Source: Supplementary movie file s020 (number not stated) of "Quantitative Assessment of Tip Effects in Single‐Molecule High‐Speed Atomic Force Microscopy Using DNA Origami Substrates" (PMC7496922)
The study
The authors use triangular DNA origami carrying biotin on mica, in an excess of the protein streptavidin, to measure whether the scanning AFM tip affects protein–ligand binding. Each side (trapezoid) of a triangle has one single biotin at its centre (monodentate site) and one biotin pair in a corner (bidentate site), so six sites per triangle. No cells are present.

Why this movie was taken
It is one of a series at different line rates and set point ratios. Imaging began after at least 1 h of incubation. One panel, continuous scanning of a 1 × 1 µm field, 512 × 512 pixels, free amplitude 3.3 nm. No dyes: brighter colour means higher; streptavidin appears as spots on the triangles. Printed clock 51 to 614 s, about 51 s per frame, which implies a 10 Hz line rate; the set point ratio (0.7, 0.8 or 0.9) is not known. Scale bar 200 nm.

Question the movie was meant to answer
Does streptavidin occupancy of the single and paired biotin sites change during continuous scanning under these settings?

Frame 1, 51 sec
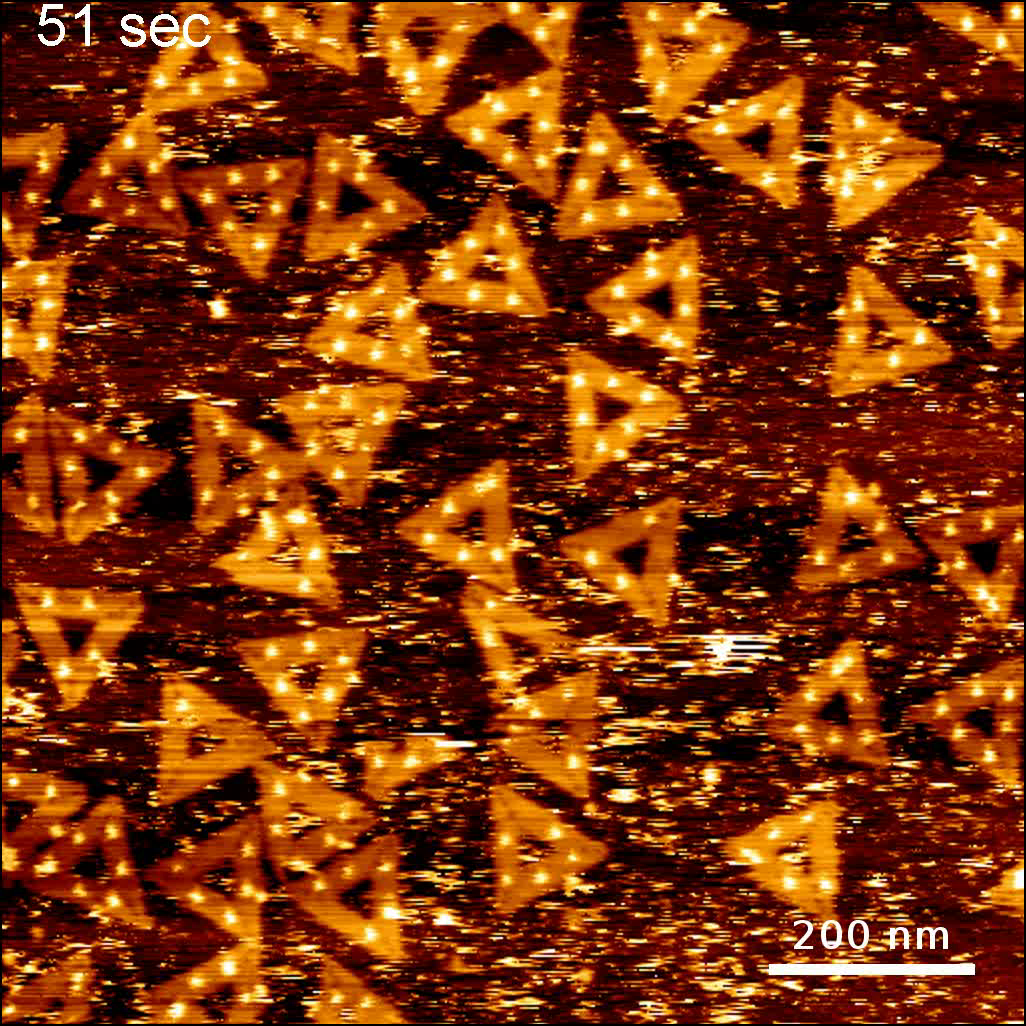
Each DNA origami triangle is a flat, rigid raft adsorbed on mica that presents six docking sites: one single biotin at the middle of each side and one biotin pair toward a corner. Streptavidin is a tetramer with four biotin pockets, so it can hold a single biotin through one pocket or a pair through two. The biotin–streptavidin bond is among the strongest non-covalent ones known, and unforced dissociation normally takes hours to days. Losses over these ten minutes would therefore suggest that the tip pulls or pushes protein off, although free streptavidin can refill any emptied site whose biotin is still intact. The pair should be the sturdier site, because both bonds must fail before the protein leaves.

After at least an hour of incubation, binding is already well advanced. Most triangles carry several raised spots at discrete positions along their sides; one in the close-up shows about six, while its neighbour to the left shows fewer, so occupancy is high but incomplete. Between triangles, short streaks along the scan lines probably come from loosely adsorbed streptavidin that moves or is pushed before the next line, though feedback noise may contribute. Most triangles are intact; a few overlap or look incomplete. This single frame cannot yet show whether the tip matters.

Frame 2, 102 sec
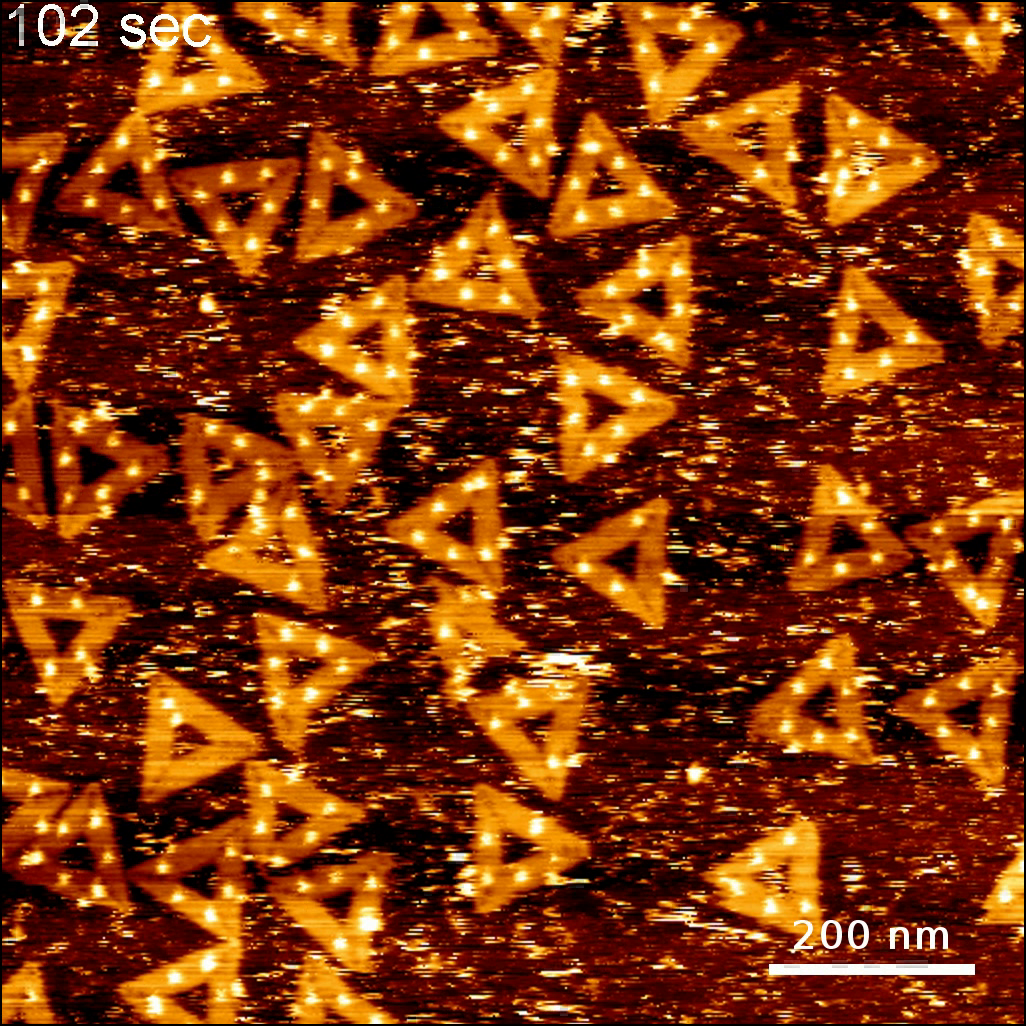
The origami rafts are less firmly anchored than their bound streptavidin. Several triangles turned or slid within about 51 s while most neighbours kept their orientation: one at the top edge turned by about 45° clockwise with its spots in place, and one in the left half turned by roughly 30° with all six. DNA is usually held on mica by exchangeable cation bridges, so a raft can be displaced without breaking its biotin bonds; tip drag and thermal motion are both plausible causes. The triangle cut by a sharp offset at 51 s is now whole, so I would correct my earlier reading: some apparently incomplete rafts had simply moved during the scan.

Streptavidin occupancy shows no decline, with about 82% of single sites and 94% of paired sites filled. The paired sites being fuller fits a protein held by two bonds. The upper triangle in the close-up keeps the same four spots. On the lower triangle one spot near the right tip is fainter, which could be a loss, but one weak reading cannot establish it. Mobile-looking streaks persist between the rafts, consistent with a remaining streptavidin supply.

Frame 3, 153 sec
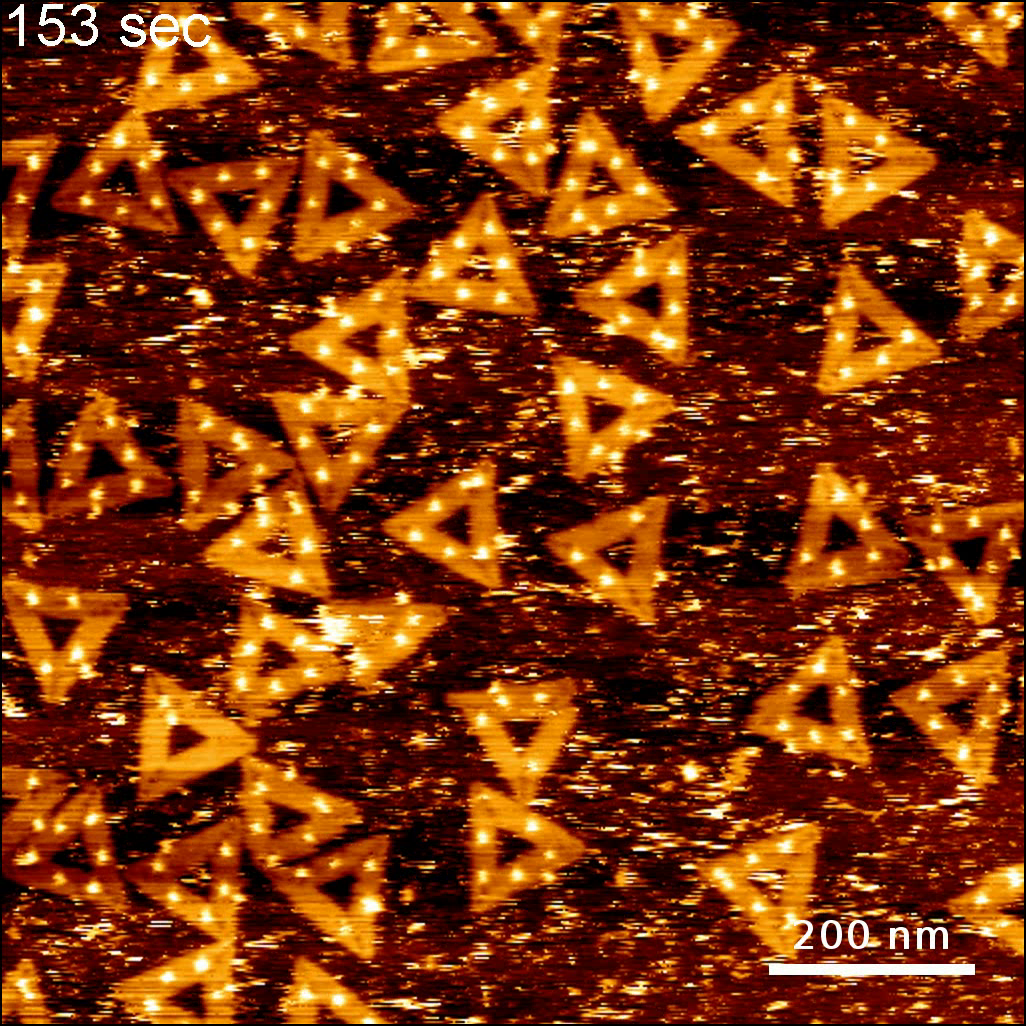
The origami rafts keep shifting on the mica while their streptavidin stays attached. The distorted raft near the centre has probably slid about 80 nm to rest against its left neighbour, though it changed too much between scans to be sure it is the same one. It still looks distorted, with a ragged bright patch at the contact, so its sites cannot be counted reliably. That neighbour also shifted by nearly 30 nm and turned about 15°, yet kept six spots, and a raft at the left edge turned about 25° while holding all of its six. Carrying protein through such movement suggests that the DNA–mica contact gives way more easily than biotin–streptavidin, whether tip drag or thermal motion moves the raft.

On the lower close-up triangle, the spot near the right tip is distinct again, so the earlier faint reading no longer supports a lasting loss. A better candidate is the right member of the upper-right pair, whose single site facing its neighbour has gone flat although the raft hardly moved; streaks over that raft in the first scans keep this tentative. Occupancy across the field shows no clear net change at either kind of site.

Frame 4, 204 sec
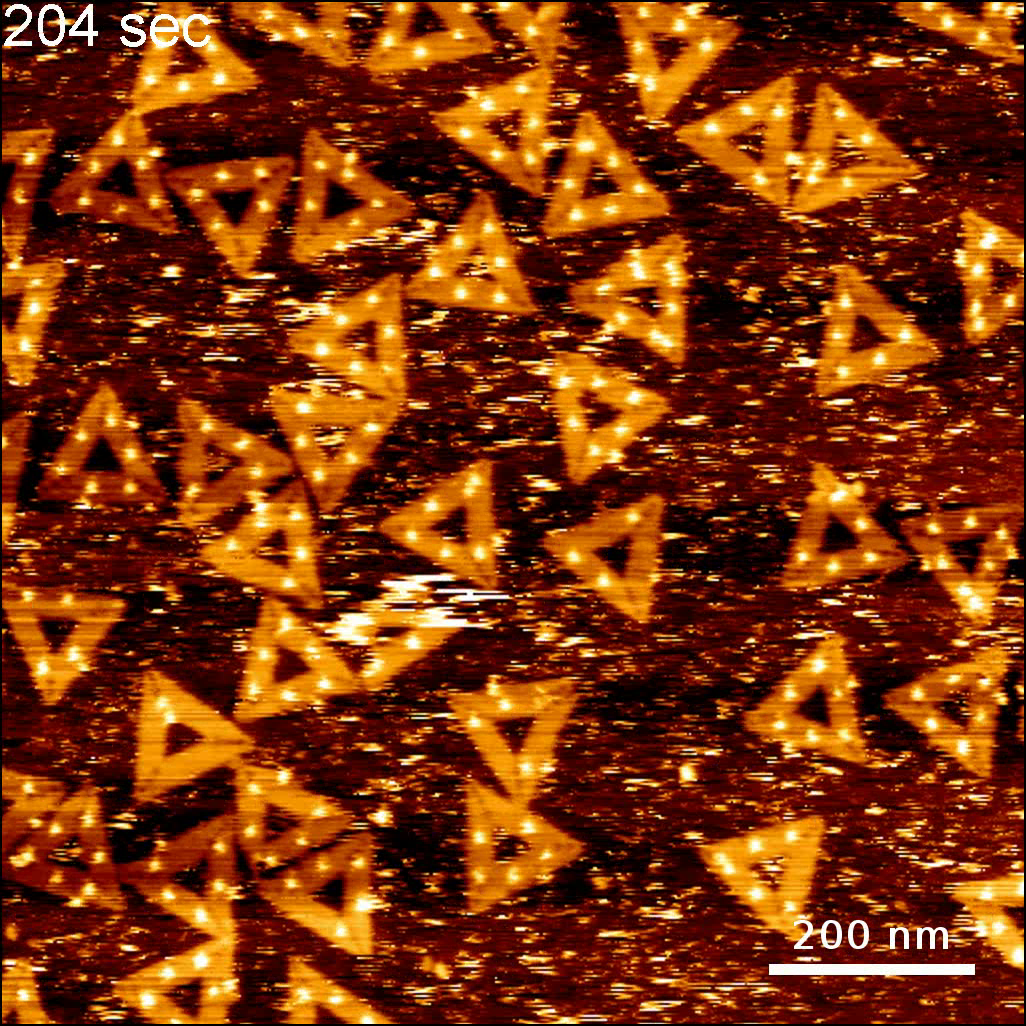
Streptavidin has now left individual sites on rafts that barely moved. In the upper-left row, the tip-down raft has lost the bright spot at the paired site near its lower tip, while its other five spots stay put and the raft itself shows no measurable shift. In the touching pair below, the lower raft has lost the spot at the single site in the middle of its top side, already weaker at 153 s, and keeps five. Unbinding on stationary rafts means the loss is not a by-product of raft movement. Tip contact could pull or push the protein off, but spontaneous release, or loss of the biotinylated strand itself, would look the same. The spot toward the right end of the upper close-up triangle's top side has also faded; earlier dimming that reversed argues for waiting there.

The distorted raft near the centre is losing its hold on the mica along one side: its lower side still scans as a firm band, but the upper side has broken into tall streaks, probably loose DNA being dragged or lifted, though a mobile aggregate could look similar. Its left neighbour turned slightly with six spots, and one raft in the upper right turned about 10° clockwise until it touched its partner. Across the field these few losses are too small to shift overall occupancy.

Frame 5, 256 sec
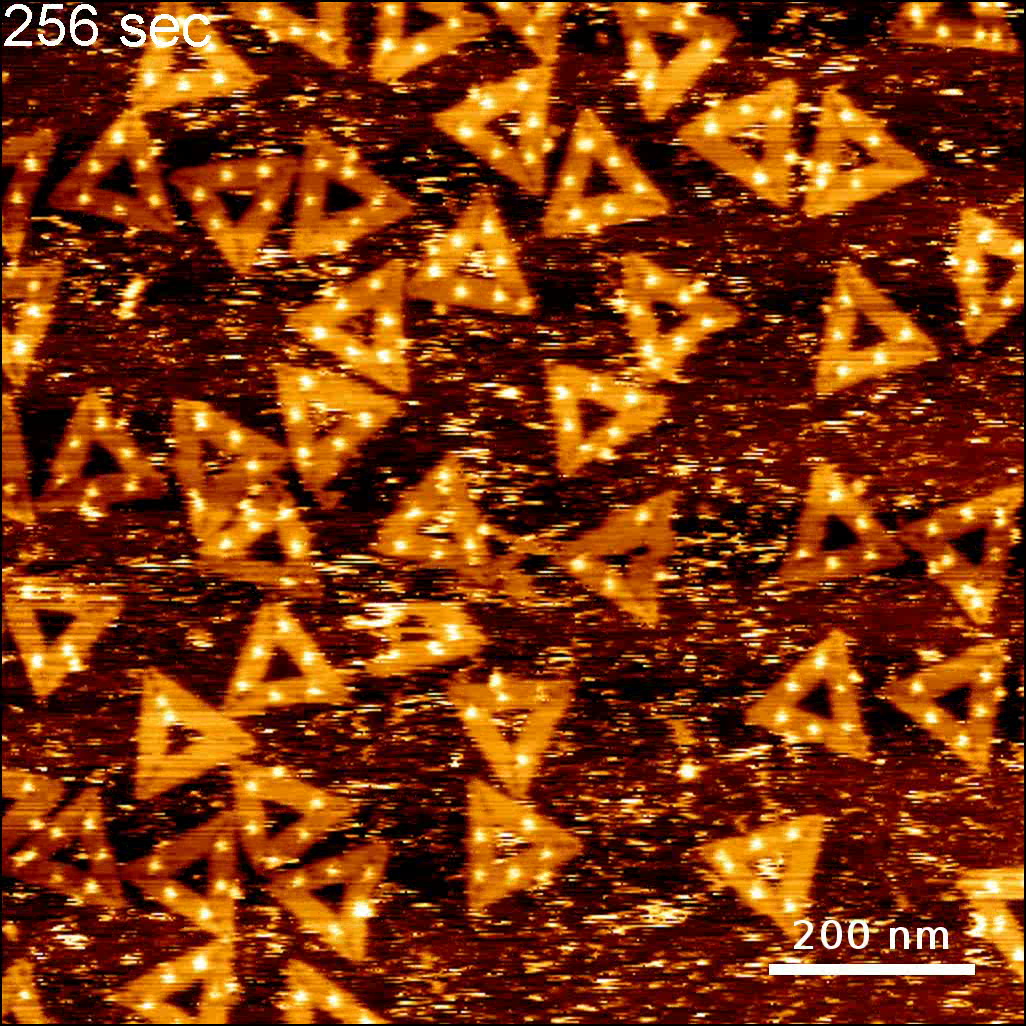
The origami rafts keep moving on the mica as intact carriers. The largest move is in the raft just right of the upper centre: it pointed left and now points right, a turn of roughly 50° or more with about 35 nm of displacement, still with six spots. A raft left of centre, the lower of the touching pair, turned about 15° clockwise with its five remaining spots intact, strong evidence that the biotin–streptavidin bonds outlast the DNA–mica contacts.

Loss of anchorage appears at least partly reversible. The distorted raft near the centre now shows more of its outline, though its upper left corner is still streaky, so my earlier "losing its hold" described a temporary state; cation bridges probably re-formed. The upper right pair has also separated, so that contact was transient.

Both sites that emptied at 204 s are still empty despite free streptavidin. A raft at the right edge, in the lower half, has now lost the spot at one single site while its other five remain. The sparsely loaded raft right of centre still holds streptavidin at four sites; the faint spot on its right side lies at a paired site that was bright at 51 and 102 s, so it is weakening rather than new protein. Overall occupancy shows no clear net change.

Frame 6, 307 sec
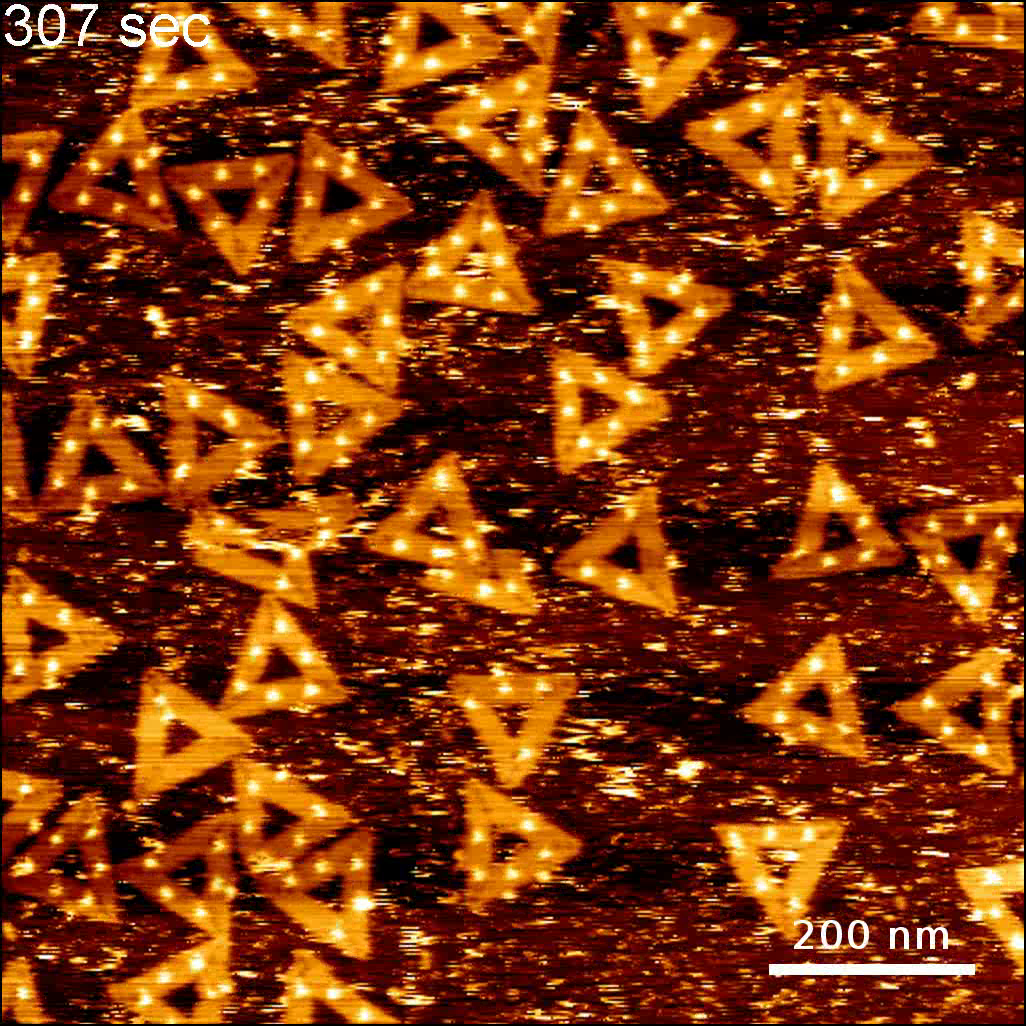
The least anchored rafts have moved on, which qualifies my last note: the distorted raft near the centre had only a brief hold, because its site is now empty. It has probably slid about 80 nm to lodge against the raft above it, where a partial raft with about three spots now lies, though its path was not caught.

The overlapping pair left of centre has separated. The upper raft now lies clear with four spots, while the lower one is broken up by streaks. It may have torn, but a shift partway through the scan would also split its outline. Other rafts turned by roughly 15° without shedding their protein, including one at the left edge and one at the lower right.

Sites are now both emptying and filling. The left-edge raft above the one that turned has lost the bright spot at one single site, keeping five, although it turned only a few degrees. On the tip-down raft below the centre, the spot that faded at 204 s toward the right of its top side is distinct again, so rebinding or better imaging is more likely there than lasting loss. The two sites that emptied at 204 s and the right-edge site that emptied at 256 s have not refilled. With such small numbers in each direction, overall occupancy shows no clear net change.

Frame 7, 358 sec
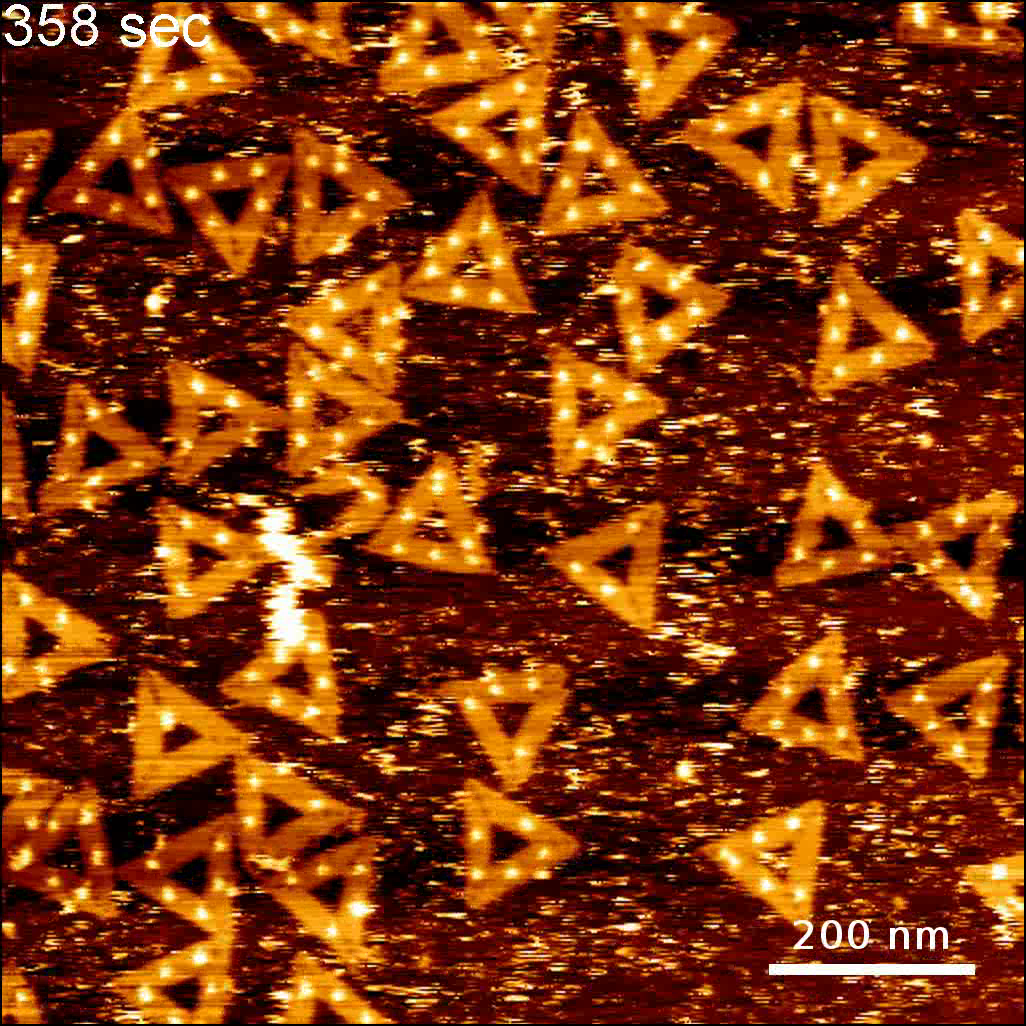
The least stable rafts have rearranged again, and a tall mass has appeared among them. The raft that looked broken up at 307 s is probably the one now whole, with about four spots, so I would drop tearing in favour of a shift during that scan. The raft below it turned by roughly 30° and still carries its spots.

Between them stands a ragged column about 150 nm long, far taller than a flat raft. It could be crumpled origami, perhaps linked by streptavidin, or a smaller clump that the tip pushed along line by line. The partial raft lodged beside the central raft has left; it may have become the hook-shaped piece nearby or joined the column.

Streptavidin has left two more sites away from the mass. In the crowded lower-left group, one raft that shifted only a few nanometres has lost the spot at a single site and keeps five. On the sparse raft right of centre, the weakening spot at a paired site is now gone, leaving three. Just above the mass, two rafts each show a fainter spot toward the right tip, including the five-spot raft, but earlier dimming reversed. The lower-right raft turned about 20° with its spots retained, and overall occupancy still changes little.

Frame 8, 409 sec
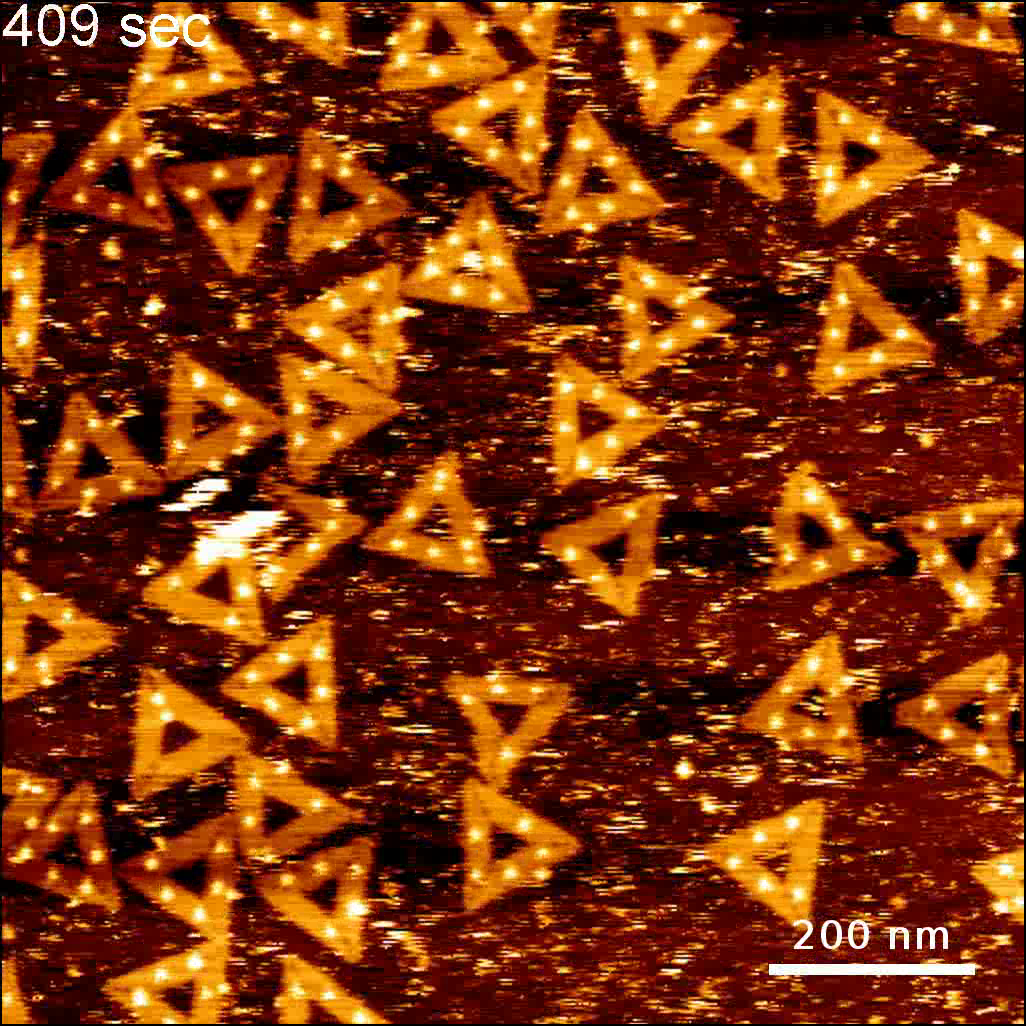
The tall mass is behaving as a loosely held object. The upright column has become two slanted stacks of streaks, one lying across the top of the raft on its left, which has turned and moved down. The new slant and the gap favour a smaller clump displaced from line to line, by the tip or by diffusion, over a rigid column. Its composition remains unknown.

The raft below the mass has come clear and carries six spots, one more than could be seen before, so the mass was probably hiding a site. The hook-shaped piece is now a larger, open V with about three spots, which weakens the idea that all of the displaced raft joined the mass.

Of the two candidate losses above, the left raft's spot is distinct again, while the right raft's is not visible and still could be unbinding. The upper-right pair has moved apart with its protein attached, and occupancy shows no clear overall decline.

